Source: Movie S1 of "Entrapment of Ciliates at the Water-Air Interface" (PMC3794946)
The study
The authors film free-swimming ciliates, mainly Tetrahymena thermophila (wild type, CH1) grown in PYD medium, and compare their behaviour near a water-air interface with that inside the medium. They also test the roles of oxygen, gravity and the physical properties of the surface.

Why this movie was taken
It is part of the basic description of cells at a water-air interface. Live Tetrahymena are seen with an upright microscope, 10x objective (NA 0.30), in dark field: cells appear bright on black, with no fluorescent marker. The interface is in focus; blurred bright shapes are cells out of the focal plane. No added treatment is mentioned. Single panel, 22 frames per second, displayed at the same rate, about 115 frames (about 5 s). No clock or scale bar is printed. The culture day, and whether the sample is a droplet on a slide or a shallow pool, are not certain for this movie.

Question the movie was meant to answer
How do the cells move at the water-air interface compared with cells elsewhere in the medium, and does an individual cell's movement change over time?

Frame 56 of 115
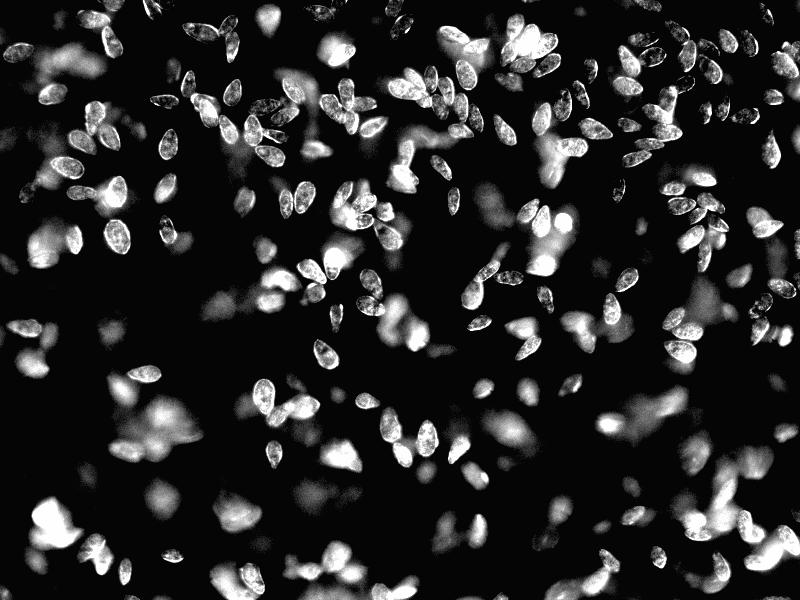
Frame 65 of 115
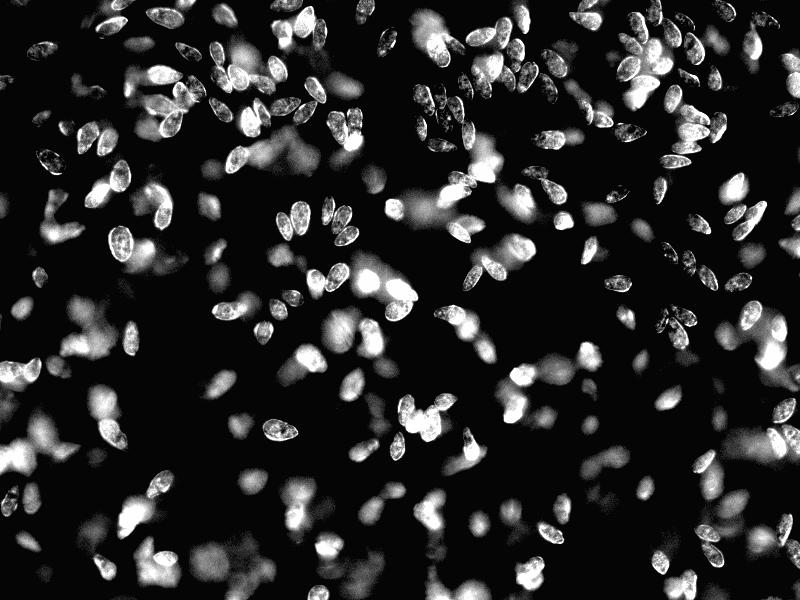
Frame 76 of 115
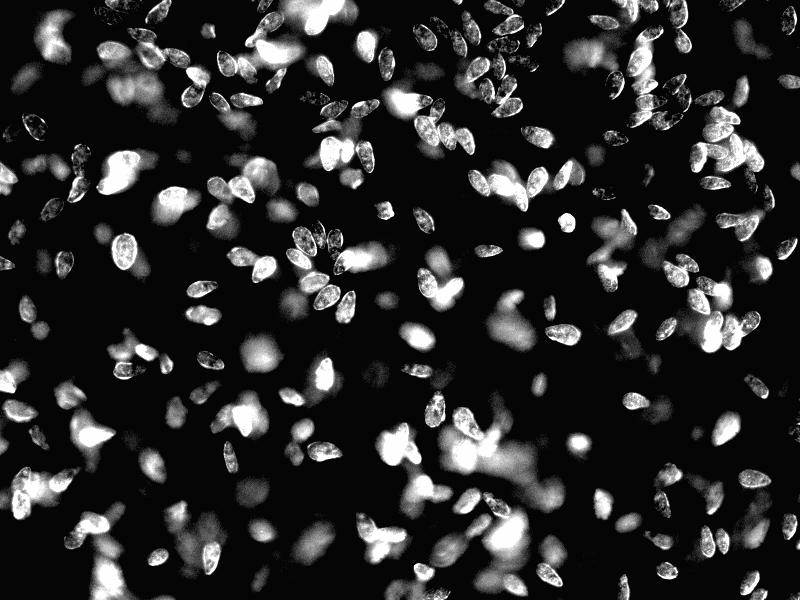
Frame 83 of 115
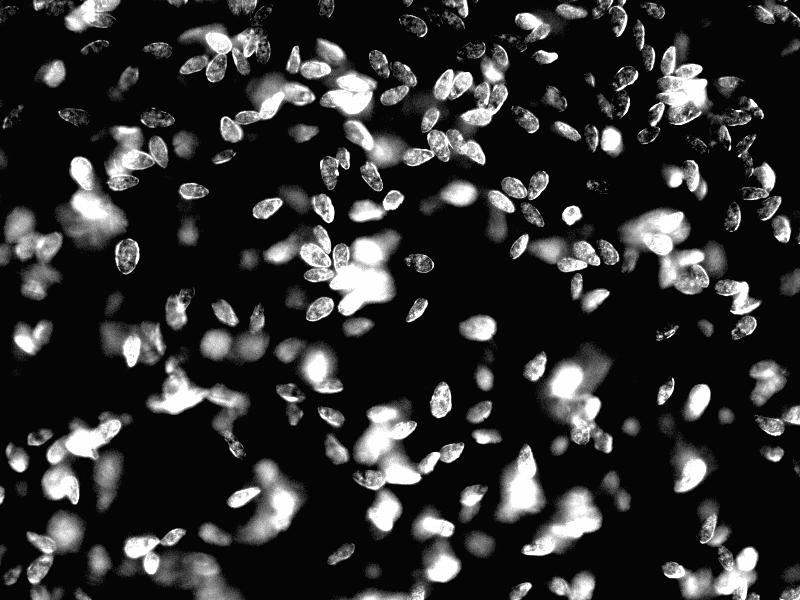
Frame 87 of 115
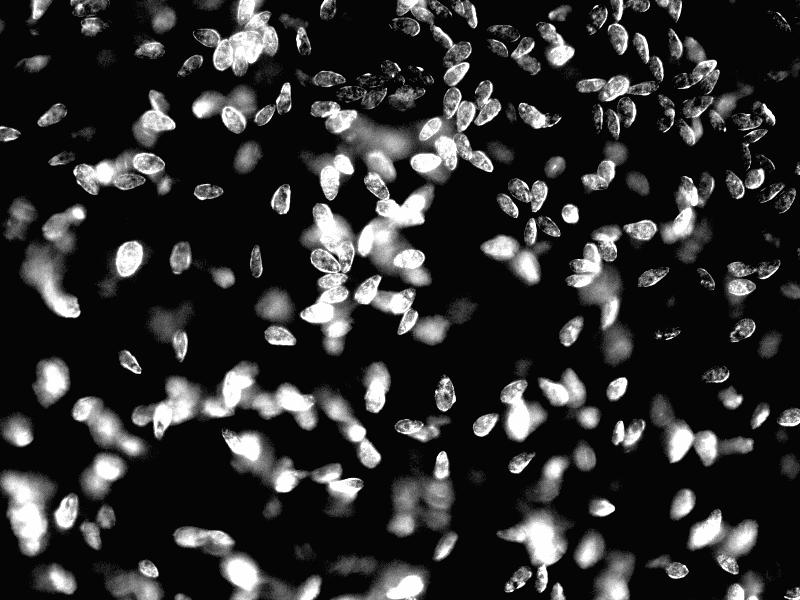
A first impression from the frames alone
Release from circling seems to come in steps: turning stops first, then the cell pauses, then it speeds up. Seen: after about one and a third counterclockwise turns, the cell holds its heading, creeps for roughly 0.3 s, then covers about one body length in 0.2 s. Inference: loss of the yaw imbalance and recovery of forward thrust are separable events. The cell may first tilt or roll and then detach from the air, or it may change its ciliary beat. A single mechanical release would be expected to change both together. Identity during the acceleration is likely but not certain, because swimmers cross beneath.

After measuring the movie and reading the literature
Circling cell stalls, then darts away
One Tetrahymena circling at the water surface stopped turning, almost stopped moving for about a quarter of a second and then sped away, but it had made a similar stop earlier without leaving and none of four other departures checked showed the stall, so this is not shown to be how cells get free.

First, what counts against a general claim. The full sequence, turning stops, cell stalls, cell speeds up, was seen in 1 of 5 releases checked by eye. Ciliary beat, depth and tilt cannot be measured at 22 frames per second from above, so no cause is tested.

The observation itself holds. A large Tetrahymena at the water-air interface makes about 1.3 counterclockwise turns. Turning at about 9 degrees per frame ends at frame 64-65. The cell creeps at about 2 px/frame through frames 66-71, regains its circling speed in frames 72-74 and jumps to 11-12 px/frame from frame 75, moving one body length in about 0.14 s. Its sharp front can be followed through the crowded frames 73-76, so it is very probably one cell.

The stall is probably not the start of release. When turning stops, speed falls rather than recovers. The same cell was in this state in frames 2-5 and then circled for 59 more frames; it nearly stopped turning again in frames 39-41. In this movie 1 of 41 automatically found straight-creeping bouts led to fast swimming, this one. Of 12 bouts after turning, seven survived inspection and one led to release; one clear neighbour turned, paused and turned on.

Other departures differ. One in this movie kept turning until it dived. Three in Movie S4 had no stall, although in two of them turning weakened or ended before or as speed rose. A looser rule, turning down and then speed up, therefore stays open. My automatic S4 count is not used, because its threshold suits that slower movie poorly.

The speed jump looks like one event: a dark internal spot keeps its place while the cell circles, and texture and width have changed once speed jumps. Glare hides frames 68-75, so an earlier small tilt is possible. Cells pass beneath in frames 69-75, but equally strong overlap in frames 47-54 did not free this cell, so a push from below is at most a possibility.

The source paper reports sudden acceleration on escape and cites this movie; its text and Figures 1-5 show no turning, pause or roll. Studies of confined or sliding ciliates describe slowing and leaving by torque, not an ordered release. What remains new is one detailed case. Fast filming of many releases, compared with pauses that end without release, would decide it.

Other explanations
A. Ordered release: loss of turning first, thrust later, about 15%. For: order real in this cell; turning declines before or as speed rises in 2 of 4 other releases. Against: stall in 0 of 4 others; 40 of 41 bouts not followed by fast swimming; in S1 track 27 turning (10-30 deg/frame clockwise) continues up to the dive. B. Active ciliary change or mild avoiding-type response, about 10%: abrupt stall fits; no reversal seen; cilia not resolved, so not tested. C. Dislodging by cells beneath, as a trigger of the second step: cannot tell; the timing fits, but frames 47-54 speak against overlap alone being enough. D. Identity swap at frames 73-76, about 10%: overlap and altered texture for; continuous sharp tip and accounted-for neighbours against.

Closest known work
Nearest: PMC3794946 (opened), sudden acceleration on escape in this same movie; left as new is only the order of turning, stall and speed in one cell. PMC5832702 (opened, passages): T. thermophila confined between plates slows and escapes by hydrodynamic torque; no stepwise release. PMC6284593 (opened, passages): stalled cilia at a solid wall give leaving, sliding or stopping; no release time course. PMC8622496 (opened, passages): accumulation of Tetrahymena at air and solid interfaces, population level. PMC8531007 (opened; the words searched gave no match): free helical swimming. PMC10206458 (abstract only): delayed avoiding reactions of Paramecium with backward swimming, not seen here.

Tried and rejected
Segmentation lost the cell at frame 71; automatic linking too short; first population run crashed, rerun in a check. Of 27 automatic escape candidates many are tracker jumps, so no escape rate is claimed; track 37 rejected as a probable identity swap. S4 bout count (253 bouts, 0 then fast) is NOT used as evidence: real S4 departures exist, the detector's speed limit is poorly suited to that slower movie, and S4 candidate 13 is a cell passing over, not a release. Ring brightness correlates weakly and positively with yaw (rho +0.33) and not clearly with speed (rho 0.15, p 0.23) during circling, so crowding does not explain yaw stops in general; this and the frame 47-54 overlap go against a simple neighbour-push reading. Searches 17-19, 21, 30, 31, 36 found no direct precedent.

